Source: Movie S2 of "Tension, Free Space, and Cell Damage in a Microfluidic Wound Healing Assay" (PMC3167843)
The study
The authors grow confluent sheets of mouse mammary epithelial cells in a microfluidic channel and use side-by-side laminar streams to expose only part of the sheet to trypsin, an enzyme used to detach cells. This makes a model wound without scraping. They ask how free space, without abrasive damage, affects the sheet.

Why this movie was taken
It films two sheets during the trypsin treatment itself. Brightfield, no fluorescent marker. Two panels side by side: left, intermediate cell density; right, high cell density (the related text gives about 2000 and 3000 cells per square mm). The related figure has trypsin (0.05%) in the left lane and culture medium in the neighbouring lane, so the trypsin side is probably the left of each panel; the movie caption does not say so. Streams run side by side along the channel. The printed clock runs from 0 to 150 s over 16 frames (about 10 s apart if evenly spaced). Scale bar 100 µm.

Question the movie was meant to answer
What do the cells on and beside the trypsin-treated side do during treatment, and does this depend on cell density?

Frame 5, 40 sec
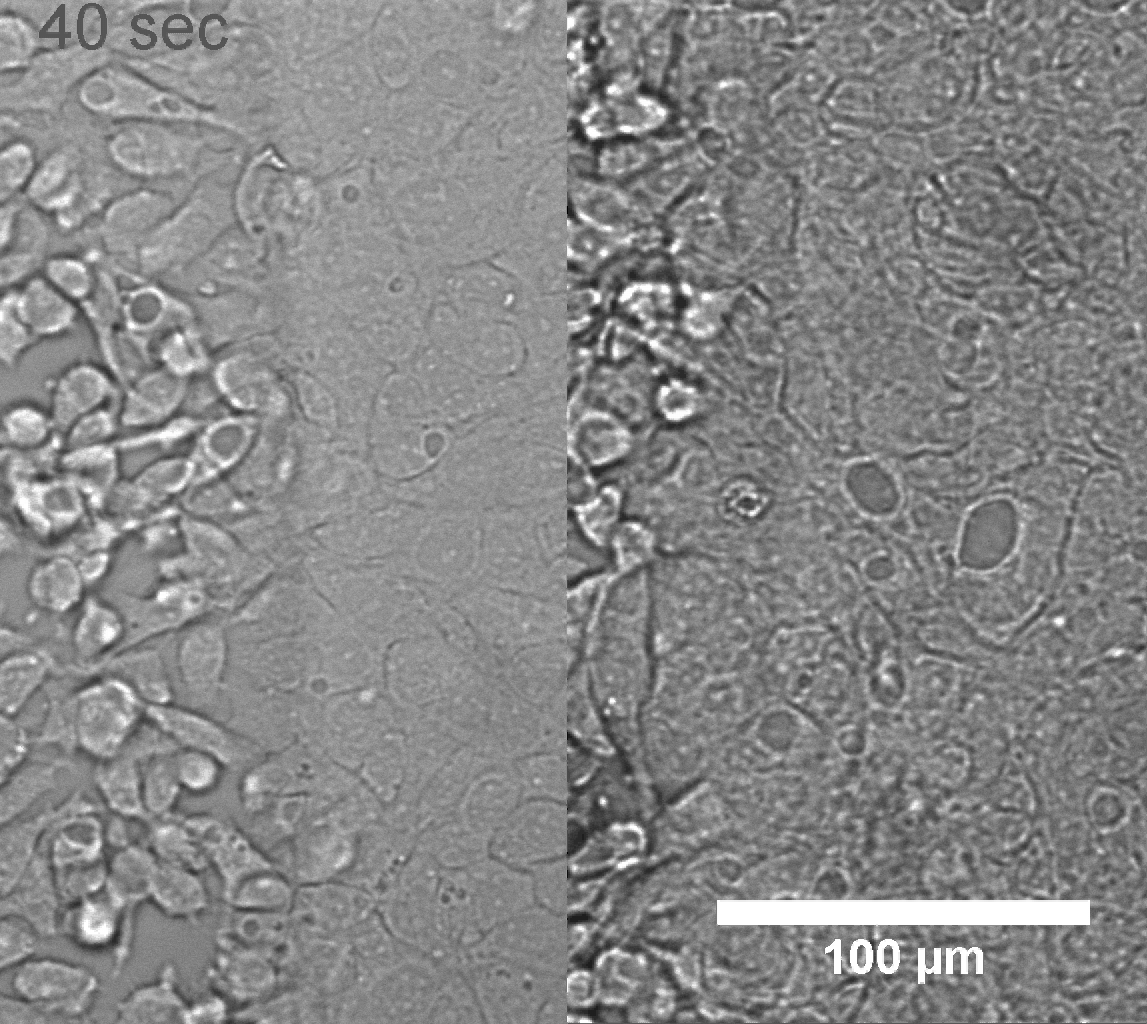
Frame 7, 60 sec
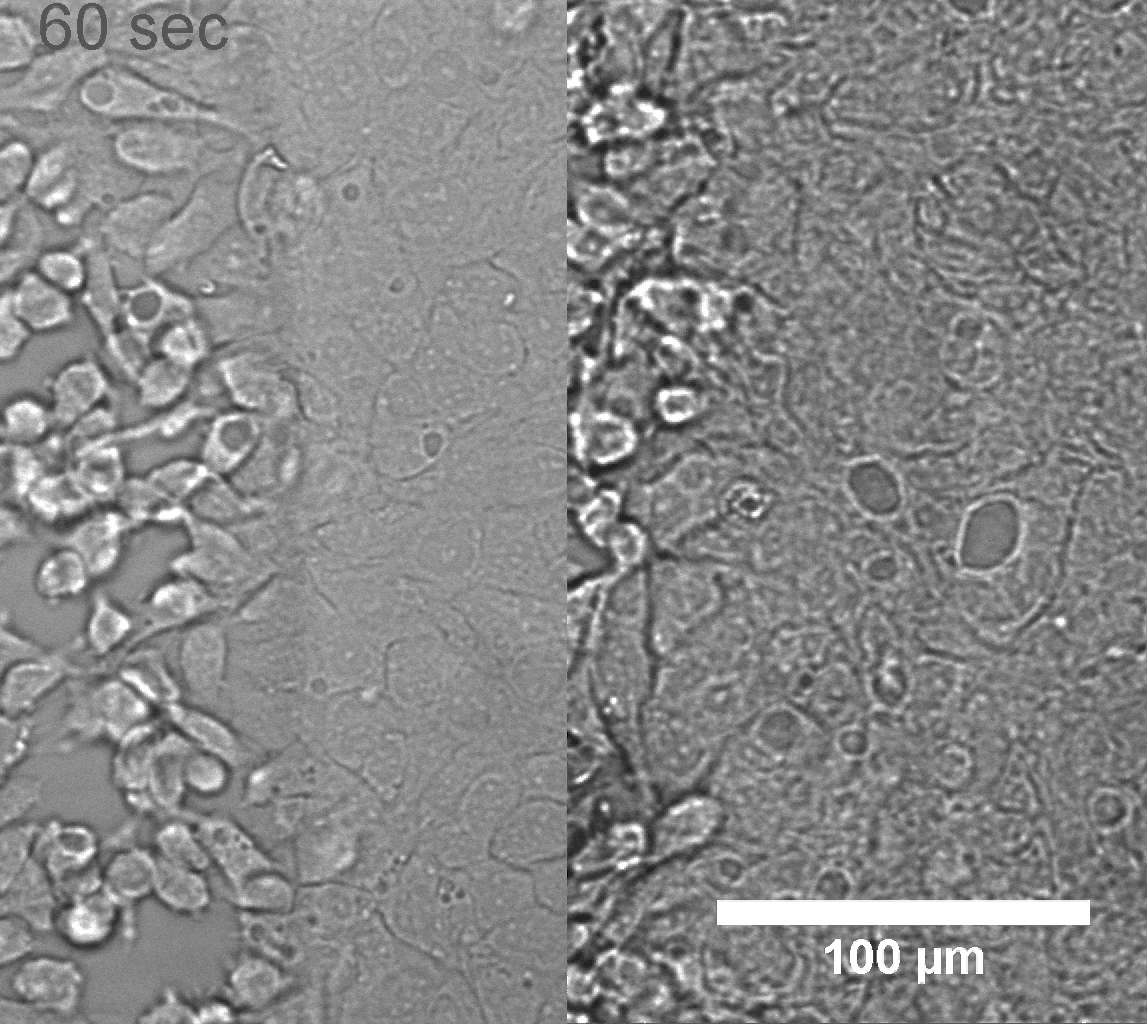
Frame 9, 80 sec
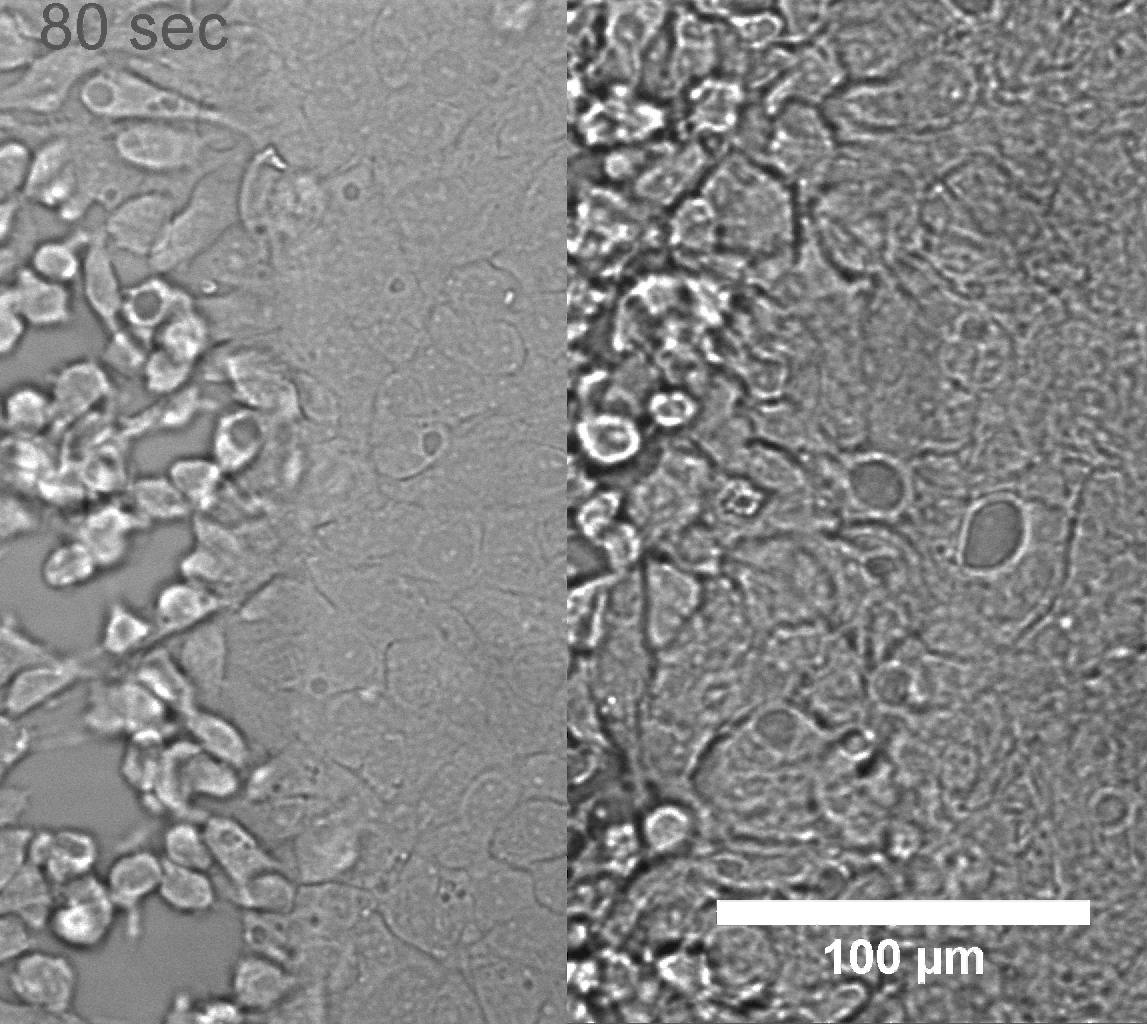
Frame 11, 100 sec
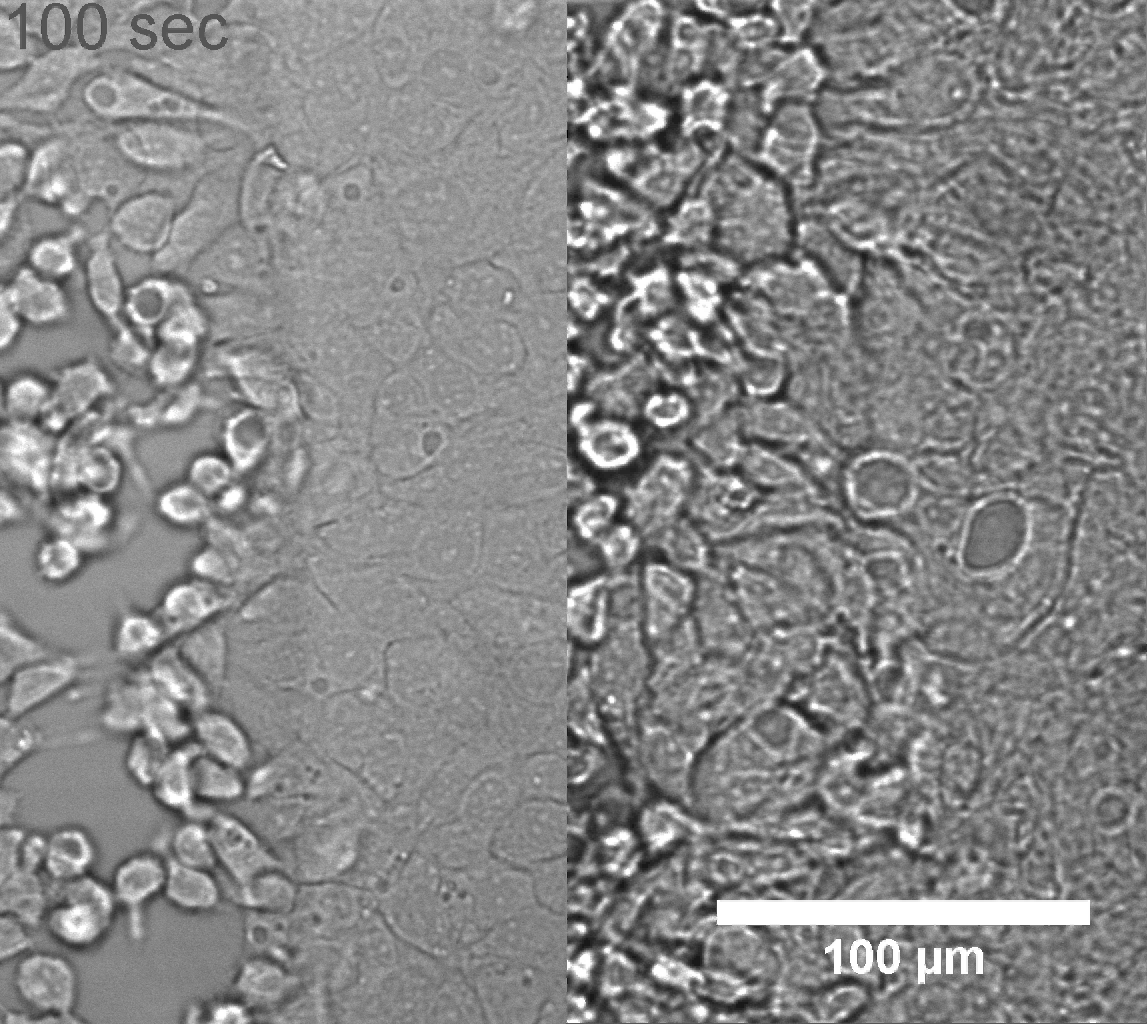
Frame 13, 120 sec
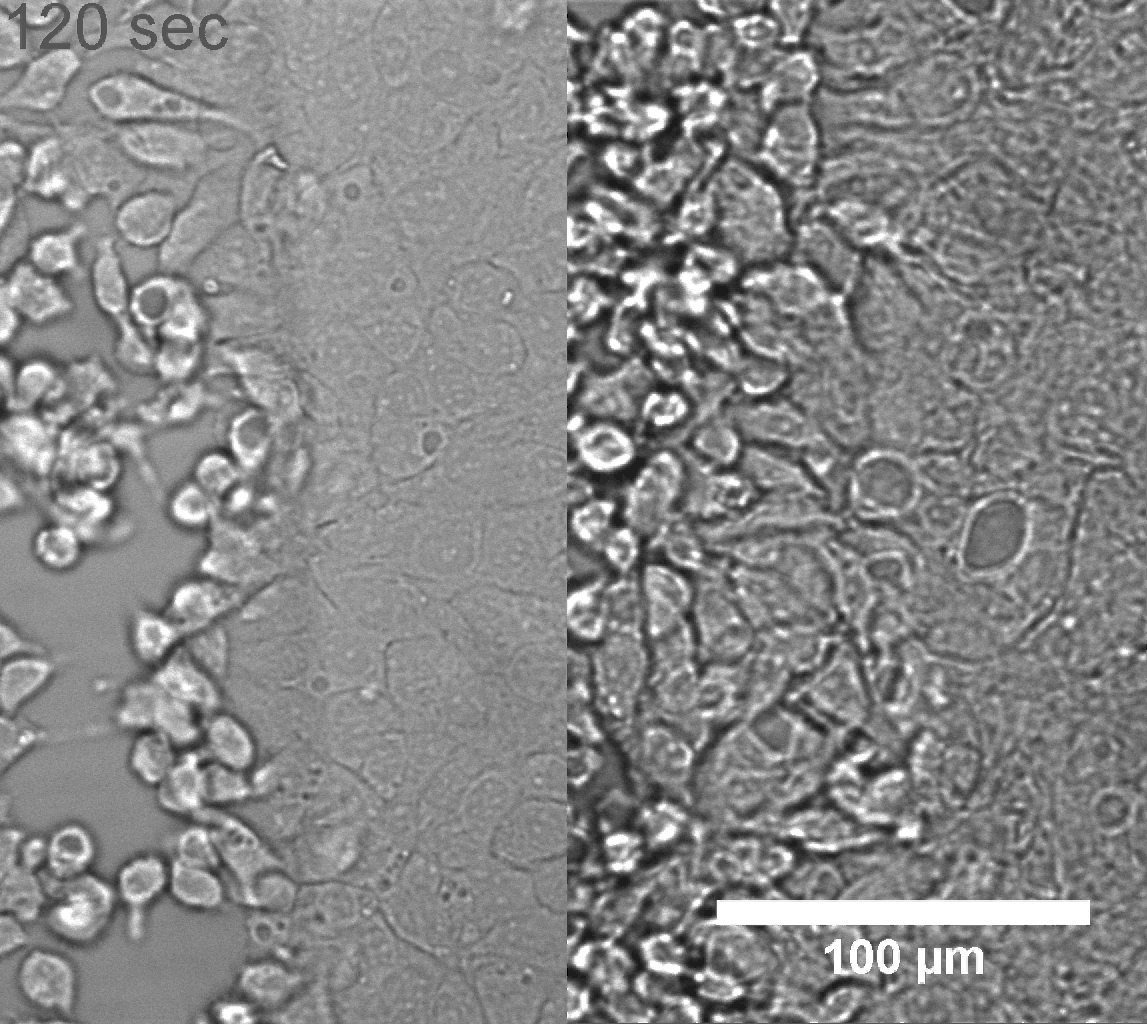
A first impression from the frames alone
Joined cells about 50 µm behind the new edge shorten away from it while loosened cells recoil the other way. Seen and measured in the notes: the attached layer moves about 2-3 µm near the line, nearly 2 µm at the deep vacuole and about half a micrometre at the far side, then stops by about 110 s. Loosened cells move the opposite way, so a stream or stage drift cannot explain both. Inference: the fading distance gives a load-sharing length set by sheet stiffness against floor adhesion. It looks longer here than in the intermediate sheet, but there is one sheet per density and the other sheet's early recoil may have been missed.

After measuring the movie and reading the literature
Cut cell sheet springs back from the cut
When an enzyme frees one side of a crowded sheet of mammary cells, the still-attached side springs back by a few micrometres, less with distance, while the freed cells shrink the other way, which the paper already measured and showed in a supplementary figure of these same two sheets.

What is untested comes first: no movie here blocks myosin during trypsin, alters floor adhesion or repeats a density, so cause and density dependence are inferred.

In the one dense sheet, the observation is real. The attached side is nearly still for 50 s, moves away from the separation line between about 50 and 100 s, and has stopped by 110-120 s. All 176 attached patches moved right, 92 of 99 patches in the loosened zone moved left, and the movement faded in 19 of 19 rows. It falls from 3.6 um near the line to 1.8 um at the deep vacuole and 1.1-1.3 um at the far side, about twice the reader's far value. Opposite motion rules out stage drift; sideways drift of 0.15 um argues against drag by the stream. An imposed shift of 2.30 pixels was read as 2.296.

Fading retraction is seen in 3 of 3 trypsin sheets: both panels here and Movie S1. Clear opposite recoil is seen in only one. In the intermediate sheet, 38 of 122 patches on the trypsin side moved left and 68 moved right.

The best explanation is release of tension held in the sheet, with floor adhesion limiting its reach. The fading length is 63 um (51-76) in the dense sheet and 27 um (24-33) in the intermediate one. Against this, the dense length is undetermined when an offset is allowed, and the intermediate sheet was already recoiling at the first frame. Focus or contrast also changed slightly. Reading the length as stiffness against adhesion remains untested. In the paper's blebbistatin experiment the density trend is the other way.

The finding is in the source paper, which is also the nearest known work. Its text reports retraction opposite the wound over more than a hundred microns, larger at high density, citing this movie. Figure 3A,B plots such fields. Figure S3 shows these very sheets, with arrows both ways in the dense one, and says that the length scale is significantly longer at high density. Tension is the authors' own explanation.

What is left is small: the numbers, the time of arrest, and a dividing line that advances about 30 um in 20 s, with 54 of 69 overlapping patches near it reversing direction. That may simply follow trypsin reaching further rows. The observation is confirmed, the interpretation partly supported, and the finding belongs to the paper.

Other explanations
1. Stage drift: excluded as the cause. 176 of 176 attached and 92 of 99 loosened patches move in opposite directions. About 1%.
2. Drag by the stream: flow runs along the channel; net dy on the attached side is 0.15 um against 1.3-3.6 um across it. About 2%.
3. Focus or rounding-up giving apparent motion: far-strip contrast variance rises from 0.0044 to 0.0055 in frames 6-12, so some change is real. Landmark matches of 0.89-0.96 argue against it as the main cause. About 4%; it may add error near the line.
4. Trypsin reaching far cells directly: the paper puts the mixing zone at about 36 um and shows E-cadherin kept in the first rows (Fig S1, a check, other samples). Trypsin was not imaged here. About 4% for the far motion; likely for the advance of the dividing line.
5. Active contraction triggered by a signal: not excluded. About 10%, possibly as well as tension release.

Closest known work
PMC3167843 (source, opened): nearest. Same sheets, same retraction, same tension explanation and same longer length at high density (Fig S3). What is left is numerical: a fading length, the 110-120 s arrest and the moving dividing line.
PMC6934480 (opened by word search only): trypsin-flow wound in fibroblasts; no match for 'retract', 'tension' or 'Murrell'.
PMC6110746 (abstract only): force-transmission length at an epithelial wound margin; no sudden release by enzyme.
PMC4309897 (abstract only): tension around a gap by traction microscopy; abstract does not describe recoil on release.

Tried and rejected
First tracking run gave no output and was rerun on a coarser grid. The offset fit of the dense sheet is undetermined. One far landmark lay too near the edge and stopped a script; others were used. Movie S1 frames 4-7 show near-uniform motion of -0.3 to -0.5 um beyond x 250 um, so later frames were used. A two-way recoil in every sheet was rejected: 38 left against 68 right of 122 patches in the intermediate sheet and no clear leftward recoil in Movie S1. Movie S3 as a myosin test was rejected: no cut is made in it. Searches for recoil length and laser-cut recoil found nothing closer.

